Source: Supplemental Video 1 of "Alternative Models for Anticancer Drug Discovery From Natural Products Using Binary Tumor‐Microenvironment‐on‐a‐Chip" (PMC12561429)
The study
The authors build a PDMS microfluidic chip in which a blood vessel compartment (human endothelial cells, HUVECs) and a tumor compartment (breast tumor spheroids in collagen gel) are grown separately and then joined, and use it to test anticancer compounds from poisonous mushrooms.

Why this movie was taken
It accompanies the discussion of conventional organ-on-a-chip co-culture, and is cited where the text discusses the collagen matrix during blood vessel formation. Time-lapse, apparently transmitted light, with no fluorescent marker; single panel. The chip design has a row of pillars between the two compartments. The caption gives no details: the dark-edged triangles are probably these pillars, the upper strip probably the vessel channel, and the area below probably collagen gel with cell clusters that may be tumor spheroids. The cell types and any treatment are not stated for this movie. The printed clock runs from 00:00 to 16:05 (hour:min), about 5 min per frame. Scale bar 200 µm.

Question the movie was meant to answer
How do the collagen matrix and the cells in and beside it behave over time during blood vessel formation in the chip?

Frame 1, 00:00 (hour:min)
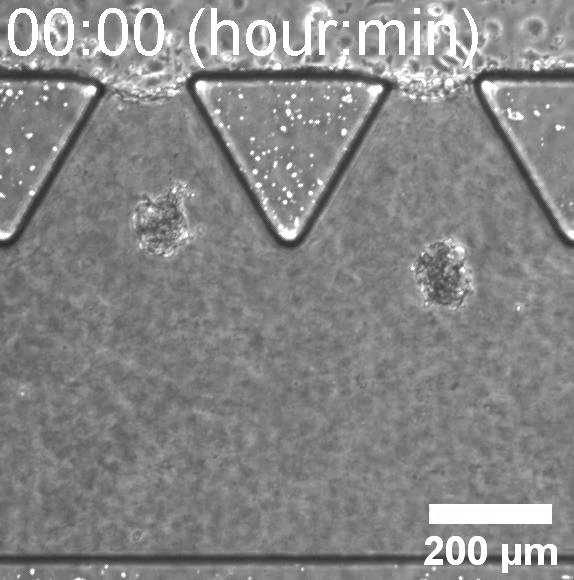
A thin wall of cells lies against a collagen gel that holds two multicellular clusters, a simplified version of a vessel lining beside tumor tissue. The cells in the channel are probably HUVECs and the clusters probably breast tumor spheroids, though nothing here labels either. The pillars pin the gel, leaving gaps about 150 µm wide where channel cells touch collagen directly. In other work, endothelial cells on collagen grip its fibrils through integrins, spread, join through VE-cadherin and pull with actomyosin. Tumor cells also pull on and digest the matrix, and their VEGF can draw endothelial cells in. Collagen is soft and held in place only by adhesion to the chip, so the film can test whether it withstands these forces while a vessel layer forms.

At the start the gel looks intact: it fills the space between the pillars and the far wall, with a fine, even texture and no visible tears or detachment. Cells are packed along both gaps, where the boundary dips slightly toward the gel, and none has clearly invaded. The clusters, each roughly 100 µm across, are still compact. Their edges are rough, and one has a small extension on the side toward the channel, possibly loosely attached cells or early outgrowth.

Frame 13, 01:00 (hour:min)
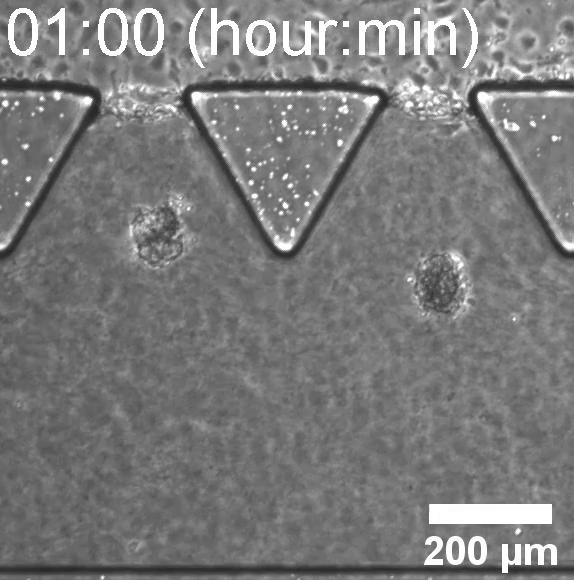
The channel cells are pushing into or pulling on the collagen surface, and the first local change appears where the gel meets a pillar. Measured against the pillars, since the whole field drifts, the cell layer's gel-side edge moves roughly 15 µm deeper in both gaps, and the layer thickens. In the gap beside the more compact cluster, a thin curved line runs down along the pillar corner by about 00:30. By 01:00, fine streaks fan from there into the gel. These could be cell protrusions creeping along the pillar, or collagen fibrils aligned by traction as the gel begins to peel from the wall. A pillar corner is a likely weak spot, because pulling force concentrates where soft gel adheres to stiff PDMS.

The clusters keep their places relative to the pillars, so the gel around them is not being dragged measurably. Both round up slightly, probably because cell–cell adhesion and cortical tension compact them. The more compact one also shows short, fine edge projections, possibly early probing of the matrix. Elsewhere the gel looks intact.

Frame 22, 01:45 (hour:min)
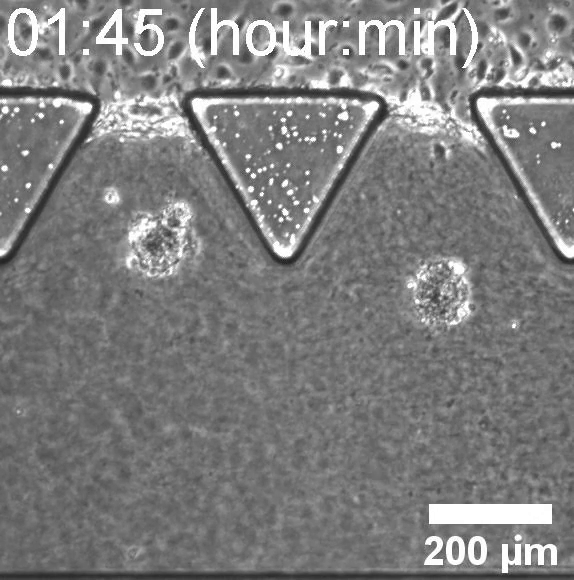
The channel cells are changing from a loose, rounded pile into a stretched sheet anchored between the pillars, as expected if they are spreading and pulling together through actomyosin. In both gaps they elongate across the opening, and relative to the pillars the gel-side edge moves roughly another 25 µm inward. Beside the more compact cluster, the layer slants down along the pillar that had the early streaks. Those streaks now look more like cell protrusions than torn collagen: by about 01:20 they lead to a dark body, which by 01:45 is a compact, roughly cell-sized form just ahead of the layer. This may be a leading cell in the gel or slipping along the chip surface.

The looser cluster becomes more irregular and slightly broader, and from about 01:20 a small body lies beside it, possibly a shed or migrating cell. A focus shift probably exaggerates the clusters' brightening and could have revealed this body. Both clusters hold position, so the bulk gel still resists the pull.

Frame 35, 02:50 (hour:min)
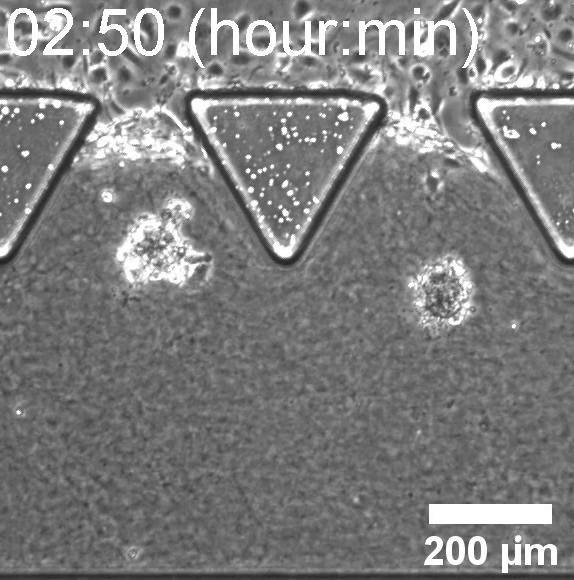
The channel cells are now moving into the collagen as a collective front, stretching their links to the cells behind. In the gap beside the looser cluster, the layer's gel-side edge goes about 35 µm deeper, fastest along the pillar walls. Its channel-side edge pulls back into an arch, with taut strands still joining it to channel cells. The small body ahead of this front does not move deeper, so the front is not shoving the gel forward as a block; it probably invades, digests or locally compacts the collagen.

In the other gap, the dark body travels about 45 µm deeper, faster than the layer behind it, with thin processes. This strengthens the migrating-cell reading, perhaps a tip-like endothelial cell.

The looser cluster is opening up: its lobe toward the channel becomes necked, and from about 01:55 a dark, flattened protrusion grows from the side facing the pillar, probably cells gripping the matrix. The compact cluster stays in place, with only a slightly fuzzier edge.

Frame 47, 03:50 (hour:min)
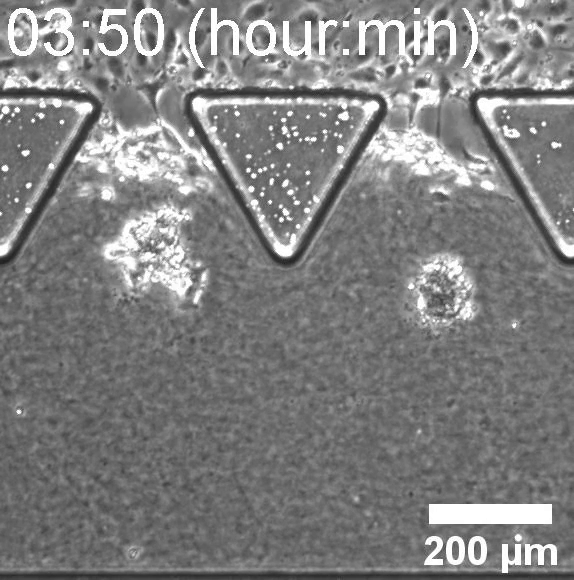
The channel cells keep advancing as a collective, and their rear is thinning into a few tension-bearing links. In both gaps the band's channel-side edge retreats roughly 20–30 µm into the opening, leaving smooth, apparently cell-poor spaces bounded by taut arcs and crossed by thin strands. This fits actomyosin pulling on cell–cell junctions faster than channel cells refill the opening, though very flat cells could also line those spaces.

Beside the looser cluster, the leading cells move about 30 µm deeper and by 03:50 reach the small body, which still holds its place, again favouring invasion or local compaction over pushing the gel. In the other gap the leading dark cell slows and flattens while the layer catches up.

The looser cluster reshapes dynamically: its channel-facing lobe merges back into the body, the pillar-side protrusion lengthens until about 03:20, then shortens and swings away from the channel, and a new one grows opposite. The cells probably probe and pull in several directions rather than homing on the vessel side. The compact cluster barely changes.

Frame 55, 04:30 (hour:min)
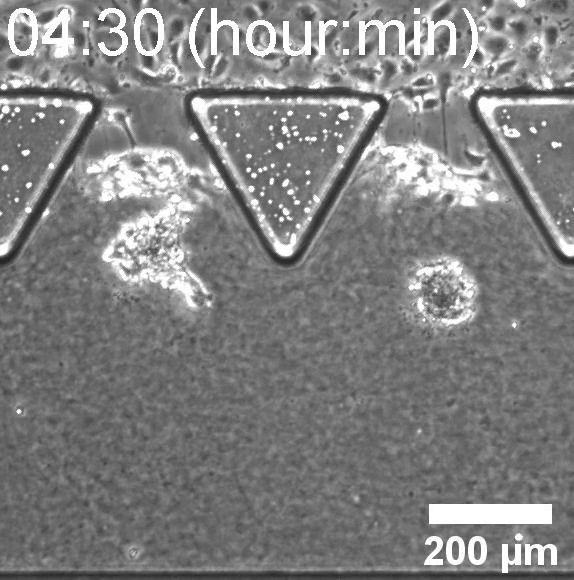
The channel cells are losing their rear anchors and rounding into a compact mass. Beside the looser cluster, the elongated cell along the pillar retracts by about 04:10, and the thin central link to the channel disappears between 04:15 and 04:25. The band's rear edge withdraws roughly 35 µm and becomes a smooth dome, while its front advances much less, so the mass is contracting as well as migrating. Actomyosin tension probably outlasted the junctions or adhesions holding the link. One strand remains near the opposite pillar corner. In the other gap the link lengthens but holds, and the layer catches the leading dark cell.

The looser cluster's channel-facing lobe now appears to touch the mass, although overlap at different depths is possible. Its far-side protrusion grows into a slender arm, so outgrowth still points both ways. The small body ahead of the front is absorbed in place, and marks deep in the gel stay put, so the bulk collagen still holds. The compact cluster barely changes.

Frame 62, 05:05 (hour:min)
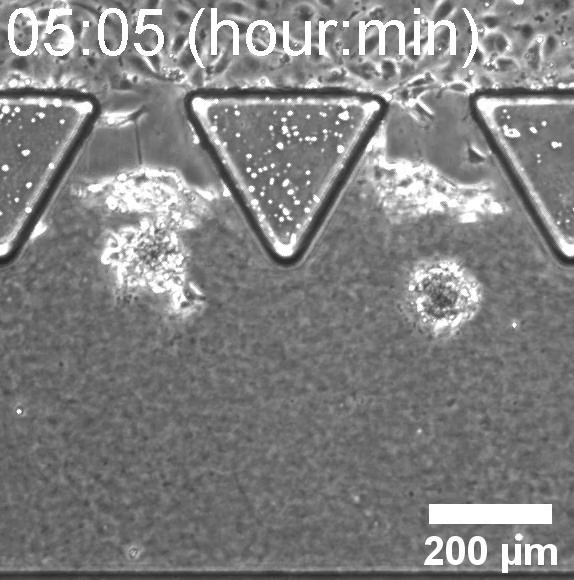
The channel cells in both gaps are now moving as masses largely cut loose from the channel. Beside the looser cluster, the rear and front both go roughly 30 µm deeper, so contraction no longer dominates as it did at 04:30. The mass also flattens and reaches toward both pillars, probably gripping new anchors as it invades. Its last strand lengthens yet holds, while the anchoring cell stretches across from the pillar corner. In the other gap, the link survives until about 05:00 and is gone by 05:05; the layer has moved about 25 µm deeper, leaving cells stretched along one pillar and a separate angular cell near the other. Tension probably outlasted the link's adhesions or junctions.

The looser cluster's contact with the mass broadens, while its far-side arm shortens and thickens, again suggesting reversible probing. It is not pushed along. The compact cluster broadens by roughly 10 µm, mostly away from the channel, perhaps early outgrowth, though focus could contribute. The deep gel still shows no displacement.

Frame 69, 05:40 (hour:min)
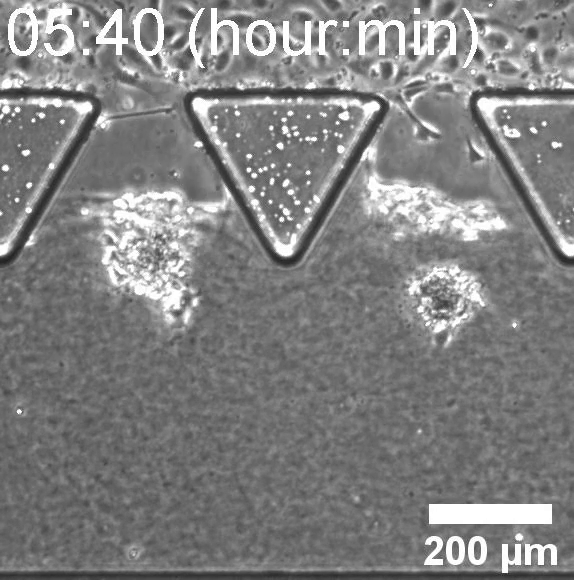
The advancing cells beside the looser cluster have lost their last visible link to the channel and joined the cluster into a single mass. That strand is gone by 05:10. The rear edge then moves about 35 µm deeper and flattens, with straight bands reaching both pillars. The cluster barely shifts, so the cells probably pile onto it and contract around it rather than pushing it, though overlap in depth could mimic merging. The freed anchoring cell narrows into a thin strand almost spanning the gap.

In the other gap, the layer goes about 30 µm deeper, still tethered along one pillar. Behind it, a corner cell elongates and broadens at its tip by about 05:35, probably starting to refill the opening. The compact cluster grows a clear protrusion on its far side by 05:30, which supports early outgrowth. At 05:20 a small, bright, rounded body appears at its channel-facing edge and reaches the band's gel side within about 10 minutes, covering roughly 30 µm. It is probably a shed cell or fragment moving at another depth than the dense gel, carried by fluid or crawling.

The smooth spaces replace the textured gel right to the pillar walls, so the collagen margin is probably being compacted or digested, while the deep gel stays fixed.

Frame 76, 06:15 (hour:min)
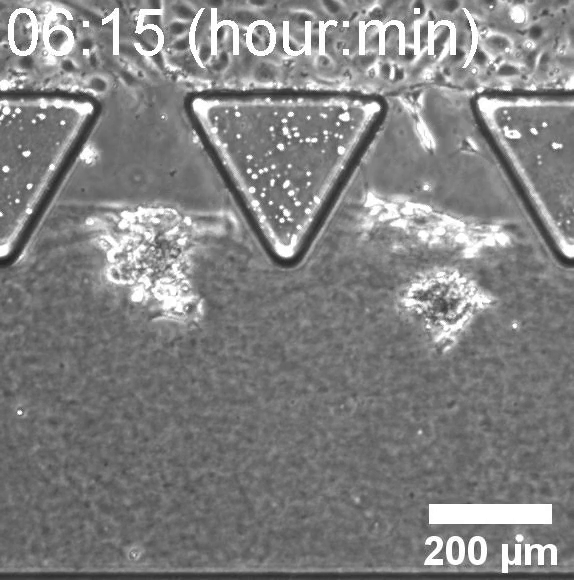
The cells are drawing the collagen margin back between the pillars more than they are spreading outward. Beside the merged mass, the rear edge moves about 20 µm deeper, at roughly half its earlier pace, while the far end barely advances, so the mass shortens. A straight textured edge now spans the gap, and curved streaks run from the mass toward a pillar, probably fibrils aligned by traction. The bands I read as cell anchors at 05:40 may therefore be partly the free collagen edge. Deep marks stay fixed, so strain remains local.

Cells behind this front refill it poorly. The strand across that gap collapses between 05:50 and 06:00, leaving a rounded body on the pillar wall, probably the same cell recoiled. In the other gap, the corner cell narrows, brightens and loses its spread tip, though channel cells begin bridging the opening. The layer there moves about 20 µm deeper and its pillar tether thins. The small bright body from the compact cluster's edge crosses this layer by about 06:05 without being deflected and drifts on in the cleared space, which suggests that it passes above or below the gel rather than through it. The compact cluster becomes angular, with a second point toward the pillar, supporting outgrowth in several directions.

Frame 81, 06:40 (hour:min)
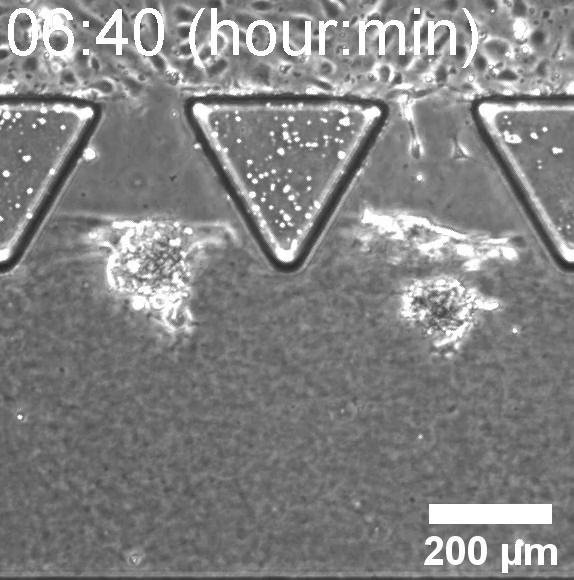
The two cell–collagen masses keep contracting the gel margin at about the same pace, near 30 µm per hour. Relative to the pillars, both rear edges go roughly 10–15 µm deeper. Beside the compact cluster, the pillar tether that had thinned is no longer discernible, and the band moves farther at that end, leaving a straighter rear edge that suggests sustained tension. The merged mass becomes rounder as its far lobe draws in its flattened side and narrows to a tail, probably another reversible protrusion. Deep gel marks still hold position, so deformation stays local.

The refill cells remain separate. The corner cell swings more directly toward the gel and extends only slightly, with a forked tip, while the angular cell draws away from the pillar and raises distinct processes, probably exploring the chip surface. The small round body from the compact cluster's edge drifts about 25 µm farther toward the channel, suggesting fluid rather than gel in this space. The compact cluster lengthens its pillar-facing point into a finger without moving, strengthening the outgrowth reading; its far-side protrusion does not advance.

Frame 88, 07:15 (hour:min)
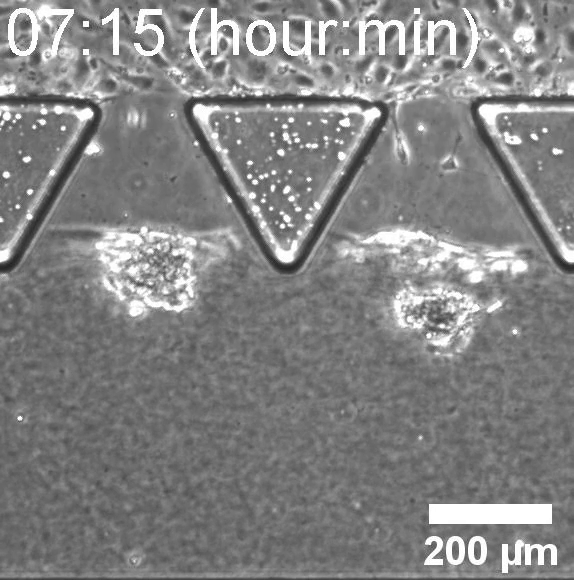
The cell–collagen masses are still contracting, and one end of the band beside the compact cluster recoils. Between 06:50 and 07:00 its sharp point near the central pillar collapses into a smooth dome. That end ends up about 35 µm deeper, against roughly 15 µm at the other, which suggests a taut attachment failed. A thin collagen edge now spans toward the pillar. The merged mass withdraws its tail by about 07:05 and rounds up, while its rear edge moves 10–15 µm deeper, supporting reversible probing.

The compact cluster's channel-facing side moves 10–15 µm deeper while its far end holds, perhaps its own contraction or the first local squeeze from the approaching band; deep gel marks stay fixed. Its finger thins at the base and now looks like an elongated cell leaving the cluster.

Refilling remains tentative. The corner cell's body shifts toward its tip, which fans out by 07:00, then narrows and swings toward the pillar. The angular cell advances about 20 µm toward the gel, trailing a process. The loose round body drifts roughly 75 µm toward the channel past both, strengthening the fluid reading.

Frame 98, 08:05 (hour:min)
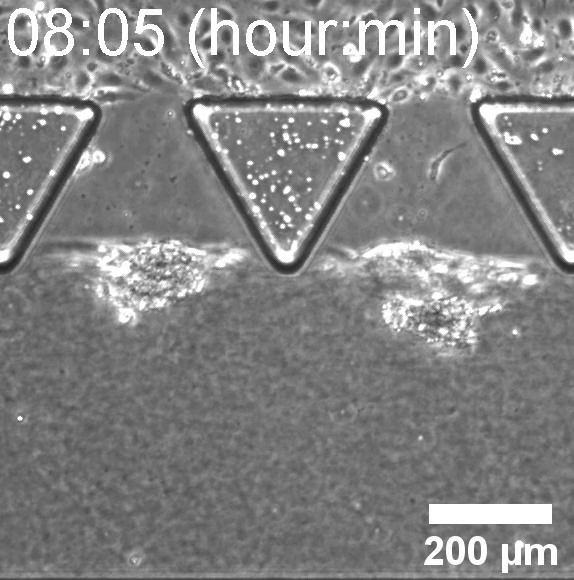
The gel margin is still contracting, while the cells meant to refill the space behind it fail to build a continuous layer. Both rear edges move about 15–20 µm deeper. The merged mass shortens and broadens along the margin, its far side barely advancing, and the streaks beside it toward the central pillar become more prominent, as expected if tension runs along the free collagen edge. Deep gel marks stay fixed.

The corner cell loses its link to the channel between 07:30 and 07:40 and becomes a rounded, isolated body, probably recoiling after its adhesions failed; it then shifts about 30 µm toward the gel. The angular cell retracts processes, then elongates by 07:40, apparently polarizing, but makes little progress gelward. In the other gap, a loose body drifts to the rounded cell on the pillar.

The compact cluster widens along the margin as its far-side protrusion shortens. Its finger rejoins it through a thicker base, so my 07:15 reading of a departing cell is weakened; reversible probing fits better.

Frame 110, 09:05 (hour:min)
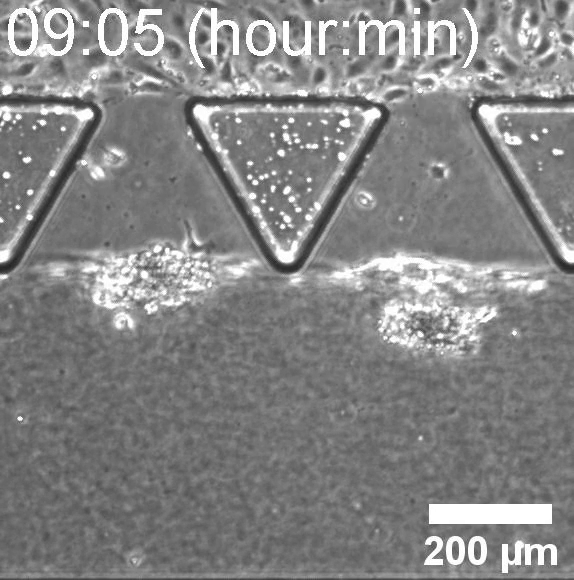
The cell masses continue to draw the collagen margin deeper, and one cell now reaches back into the space they cleared. Both rear edges retreat about 15–20 µm, leaving the margin almost level with the pillar tips, so little gel remains pinned between the pillars. The merged mass widens along the margin while its far side barely moves, and the compact cluster's channel-facing side is displaced about 10 µm. Its far side and a nearby gel mark hold, so strain is still local.

From the merged mass, a faint extension appears by 08:25, then retracts. A stronger one emerges by 08:45, briefly fans at its tip and stands about 40 µm tall by 09:05, probably a cell probing the bare chip surface.

The isolated cells still do not rebuild a layer. The angular cell stretches until about 08:35, then withdraws its processes into a compact body, probably from weak adhesion. The rounded former corner cell moves about 50 µm gelward beside the pillar, and the bodies on the opposite pillar come off its wall; crawling or fluid drift could explain either.

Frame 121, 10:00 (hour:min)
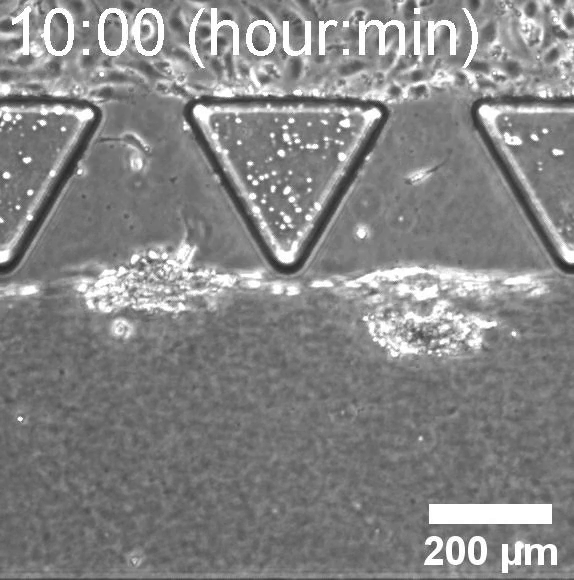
The contracting cells have now drawn the collagen margin level with the pillar tips, so the gel is reaching its last pinning points. The free edge retreats only about 10–20 µm in both gaps, and short stretches of compacted material line up beneath the central pillar tip, joining the two margins into one nearly straight edge. Such a line suggests tension now runs between the two masses, which both widen along it by roughly 20–60 µm. Deep marks hold, so bulk collagen still resists; a round body beside the merged mass moves about 12 µm deeper, by crawling or a local push.

The merged mass's probe swings toward the central pillar by 09:30, retracts by 09:50, and a new one rises by 10:00: repeated exploration without lasting adhesion.

The isolated cells are livelier. One on the merged-mass side re-spreads from about 09:15 and regains a long process to the pillar, favouring a living cell over drifting debris. The angular cell polarizes into a spindle after 09:30. The former corner cell moves another 50 µm gelward. Still, no layer re-forms.

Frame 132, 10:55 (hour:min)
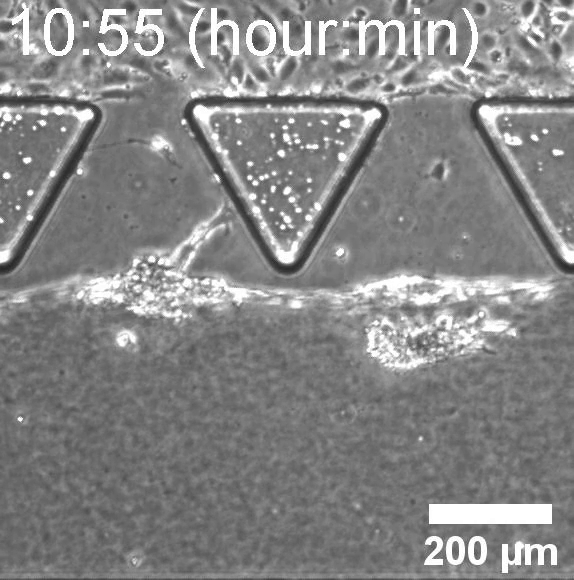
The contracting collagen margin has now come off the central pillar tip, losing a visible pinning point. The broken stretches of compacted material join into a continuous, sagging cable by about 10:30, and by 10:55 a clear space of roughly 25–30 µm separates it from the pillar. Tension is probably carried directly between the two masses. The compact cluster's far side moves about 20 µm deeper and the round body beside the merged mass about 18 µm, so displacement now reaches beyond the margin, although deeper marks stay fixed.

The merged mass's probe finally reaches an anchor: its tip fans and forks, meets the pillar wall by about 10:35, and remains there as a roughly 100 µm strand. My 10:00 reading of exploration without lasting adhesion no longer holds for this probe. The compact cluster also extends about 30 µm sideways, reaching a small nearby body.

The isolated cell tethered to the outer pillar rounds and lengthens its process, while the spindle cell shortens, so neither rebuilds a layer.

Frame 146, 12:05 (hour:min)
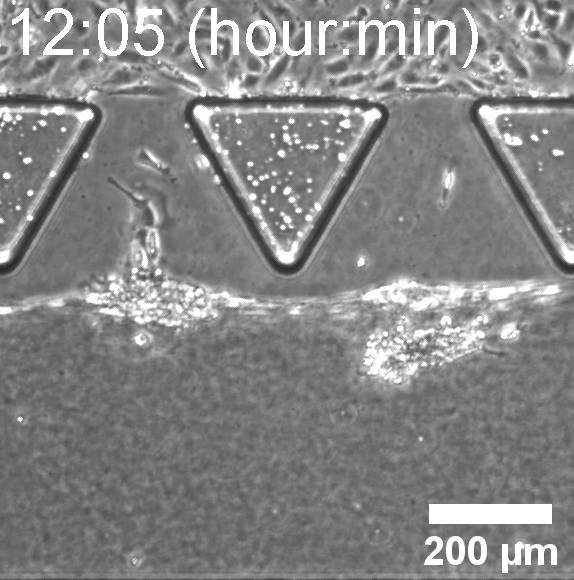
The merged mass keeps sending cells into the cleared space, but their hold on the chip is brief. Its strand comes off the central pillar between 11:05 and 11:10, swings upright and lengthens to about 150 µm, nearing the isolated cell by 11:40 without lasting contact; its tip then turns toward the outer pillar. So the anchor reported at 10:55 was temporary. Elongated bodies near the base suggest several cells in file. Side protrusions fan out around 11:30–11:40, then mostly retract.

The isolated cell's long process leaves the outer pillar in the same five minutes and then shortens, while a round body separates toward the central pillar. Two separate holds failing together could be coincidence, or a brief disturbance of the medium that broke both. The cell's earlier rounding may have been this body lying over it, although division is possible. In the other gap, the angular cell becomes a spindle again.

The collagen margin sinks another 10–20 µm in places, and the compact cluster's far side goes about 20 µm deeper. Deep marks stay fixed. The body beneath the merged mass shifts about 25 µm sideways but no deeper, favouring crawling over a push.

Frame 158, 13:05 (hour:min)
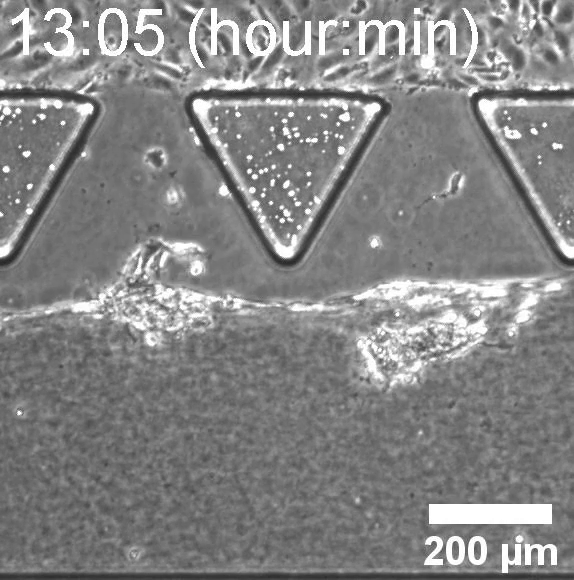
The merged mass again builds a bridge across the cleared space, and again its anchor fails. The upright strand shortens by 12:15, then new elongated cells extend from its base and lean toward the central pillar, reaching its wall at about 12:55. By 13:00 the bridge has recoiled, and by 13:05 it is a folded stump, its tip bent back beside a bright rounded body. This fast collapse after slow extension suggests that contractile tension exceeded adhesion to the pillar, although the field also shifts slightly at 12:45–13:00, so a small disturbance could have helped. The rounded body itself came off the mass's channel-facing edge at 12:20–12:30, probably a cell or fragment shed from the mass.

The isolated cell nearby stays stretched until 12:35, then rounds up by 12:45 and remains so. Detachment, mitotic rounding or death are all possible; no division is seen. The spindle cell in the other gap briefly lengthens, then bends and shortens.

The collagen margin sinks roughly 10–20 µm in places, and the compact cluster's far side about 20 µm, while deep marks stay fixed. Elongated bodies now line up between the margin and that cluster's flank, possibly cells bridging them under tension.

